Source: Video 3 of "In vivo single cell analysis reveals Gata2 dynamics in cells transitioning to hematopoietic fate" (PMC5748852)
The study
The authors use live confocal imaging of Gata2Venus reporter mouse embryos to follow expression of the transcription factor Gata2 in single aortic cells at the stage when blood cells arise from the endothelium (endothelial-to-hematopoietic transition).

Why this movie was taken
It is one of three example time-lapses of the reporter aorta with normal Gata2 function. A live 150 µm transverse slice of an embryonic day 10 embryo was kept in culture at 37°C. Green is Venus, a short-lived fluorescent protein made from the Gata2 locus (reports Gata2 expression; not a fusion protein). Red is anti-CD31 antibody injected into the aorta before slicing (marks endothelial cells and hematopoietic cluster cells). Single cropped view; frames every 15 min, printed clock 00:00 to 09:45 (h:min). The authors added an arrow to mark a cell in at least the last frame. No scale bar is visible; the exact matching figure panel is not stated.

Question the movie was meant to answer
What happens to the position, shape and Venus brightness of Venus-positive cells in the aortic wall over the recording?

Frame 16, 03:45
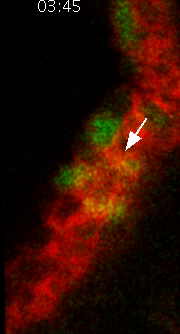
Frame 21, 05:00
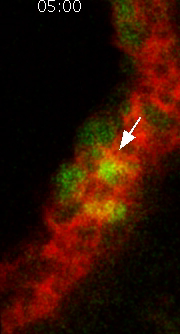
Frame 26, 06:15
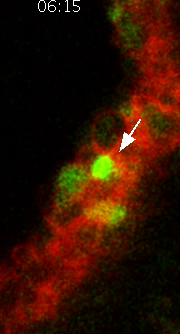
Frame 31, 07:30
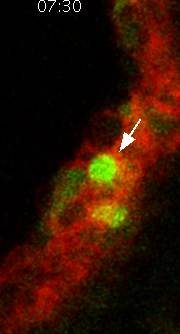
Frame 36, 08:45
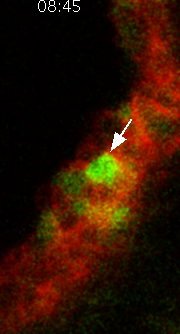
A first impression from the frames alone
An embedded cell surges from low to very high Gata2 reporter within about 1.5 h, then holds a long high phase without emerging. Seen: the authors' arrow appears at 03:45, when the site is only weakly Venus-positive. Venus climbs from 04:30, most steeply 05:45 to 06:00, while the bright area also grows, so shrinkage that concentrates old reporter cannot explain the rise. The cell stays strong for about 3 h. Its fall after 08:45 is confounded by a channel-wide Venus drop. Known: Venus from this locus is short-lived, so brightness can follow transcription with a delay. Inference: this is the rising half and plateau of a large Gata2 pulse that comes before any emergence. Movement of a fuller cell section into focus is the main rival. The display is saturated near the peak, so the true amplitude is hidden.

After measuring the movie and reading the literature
Wall cell's Gata2 reporter surge, already plotted
In one embryonic aorta, one cell in the wall brightens strongly in a Gata2 reporter and stays bright for about three hours; the paper already plots this cell, with only about a twofold rise in its 3D tracking, and the movie cannot settle whether the dim cell first arrowed is the same cell.

The tests this claim most needs cannot be run here: the z-stack, unsaturated data and a constant marker in the same cell are missing. What follows concerns one cell in one movie.

Around five hours into the recording, a cell in the CD31-positive aortic wall becomes the brightest Venus object in view. The brightening is real in the pixels. Smoothed peak green goes from 124 at 04:30 to 253 at 06:00 while the bright area grows [9]; drift is small and a neighbouring deep cell brightens far less [18]. The site stays bright until about 08:30. More than 200 pixels are clipped at the peak [1], so its height cannot be read, and the later fall is shared by a neighbour [18].

Whether one cell goes from low to very high is not settled. The dim signal first arrowed is a patch fading since time zero [7,18], centred about 20 pixels from the later bright spot, roughly two-thirds of a cell diameter. Profiles need two components in 9 of 9 frames between 04:30 and 06:30, which suggests a second, dim cell. Against that, the maximum slides through intermediate positions, as one moving cell would, and the dim component is a separate peak in only one of those frames [37].

The source paper already contains the result. Video 3 belongs to Fig. 2 C [15], and Fig. 2 Ci plots the arrowed cell: about 85 at 3.5 h, about 163 at 6.1 h, a plateau near 140, a fall after 8.2 h [25]. The authors tracked in 3D to exclude focus changes and used raw-data and DNA-dye controls [11,17]. That supports a genuine pulse of about twofold over 2.5 h. The larger change on screen is best explained by contrast, clipping and perhaps movement into the displayed plane; this is inference, since the two intensity scales differ. Arrowed cells in both other videos also change strongly, but neither repeats this long plateau inside the wall [20,33].

Time order is a further caution. By eye, 11 of 12 Fig. 2 C panels run opposite to the movie and one agrees [22-24]. The hand-read plot also fits the movie better mirrored (0.75-0.91) than in clock order (0.35-0.53) [33], although the peak and dip near 06:00-06:30 favour clock order [1,25]. The pulse is clipped and nearly symmetric, so this is unresolved. It may be a layout error.

The cell has not detached by the last frame; its centre moves about 10 pixels toward the lumen early and then stays [26]. 'Before any emergence' is untested. The biology here is the paper's own; the first reader overstated amplitude and certainty of identity.

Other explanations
1) Only a cell moving into focus or into the site, no expression change: 0.2. For: lateral shift, two-component profiles in 9 of 9 frames [37], display-versus-3D mismatch. Against: 3D object mean still rises about 1.9-fold [25].
2) Exactly as the first reader states (one embedded cell, low to very high in 1.5 h): 0.15. For: smooth brightening, area growth [9], continuous movement of the maximum through intermediate positions [37]. Against: Ci is slower and about twofold; identity unresolved.
3) Mitosis or death: 0.03. For: compact body at 05:45-06:15, irregular at 06:30 [2,3]. Against: no two equal daughters, unlike Fig. S4 where Venus dims and splits [39]; stays bright for hours.
4) Shrinkage concentrating old reporter: 0.02 (bright area grows [9], but clipped).
Cross-cutting, time order: by eye, 11 of 12 Fig. 2 C panels (labels 4:00-9:00) run opposite to the movie (5:00 resembles movie 09:00, 8:00 resembles 06:00, 9:00 resembles 05:00); 1 of 12 (9:30) fits clock order. The 4:00 panel has no certain counterpart in the movie [22,23,24]. Hand-read Ci against the movie: r 0.35-0.53 in clock order and 0.75-0.91 mirrored about 7 h over four metrics [33] (a first metric gave 0.62 and 0.91 [26]). For clock order: clipped-pixel peak at 06:00-06:15 and drop at 06:30 match Ci's peak (6.1 h) and dip (about 6.3 h) [1,25]. CD31 sharpness gave no direction (r=-0.01) [26]. Not settled: if the movie were the reversed one, the 'surge' would be a fall.

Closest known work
PMC5748852 (source, opened): same movie, same cell, same rise-plateau-fall, read as pulsatile Gata2 reporter expression during EHT; it gives about twofold by 3D MFI. PMC8505554 (opened at passages [36]): abstract restating rapid pulsatile Gata2Venus changes in transitioning cells, no new traces. PMC6066910 (search abstract only, not opened): GATA2 promotes EHT in human cells, no live dynamics. Left as new: nothing about the biology; only an unconfirmed note that Fig. 2 C and the movie disagree in order. No correction to the paper was found in one search [34].

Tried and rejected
Two-Gaussian image fit: unstable after 06:15 (width at bound, rms above 20) [18]. Kymograph and one- versus two-peak profile fits: mixed result, so my first claim that the low and high states are probably different cells is withdrawn to 'not settled' [37]. CD31 sharpness as arrow of time: trend in Video 2 (r=0.86), none here [26]. Gain change and drift as cause of the rise: rejected [18]. Numerical matching of Fig. 2 C to frames: impossible, figure files not in the sandbox [21], so the match is by eye. True amplitude: not recoverable.

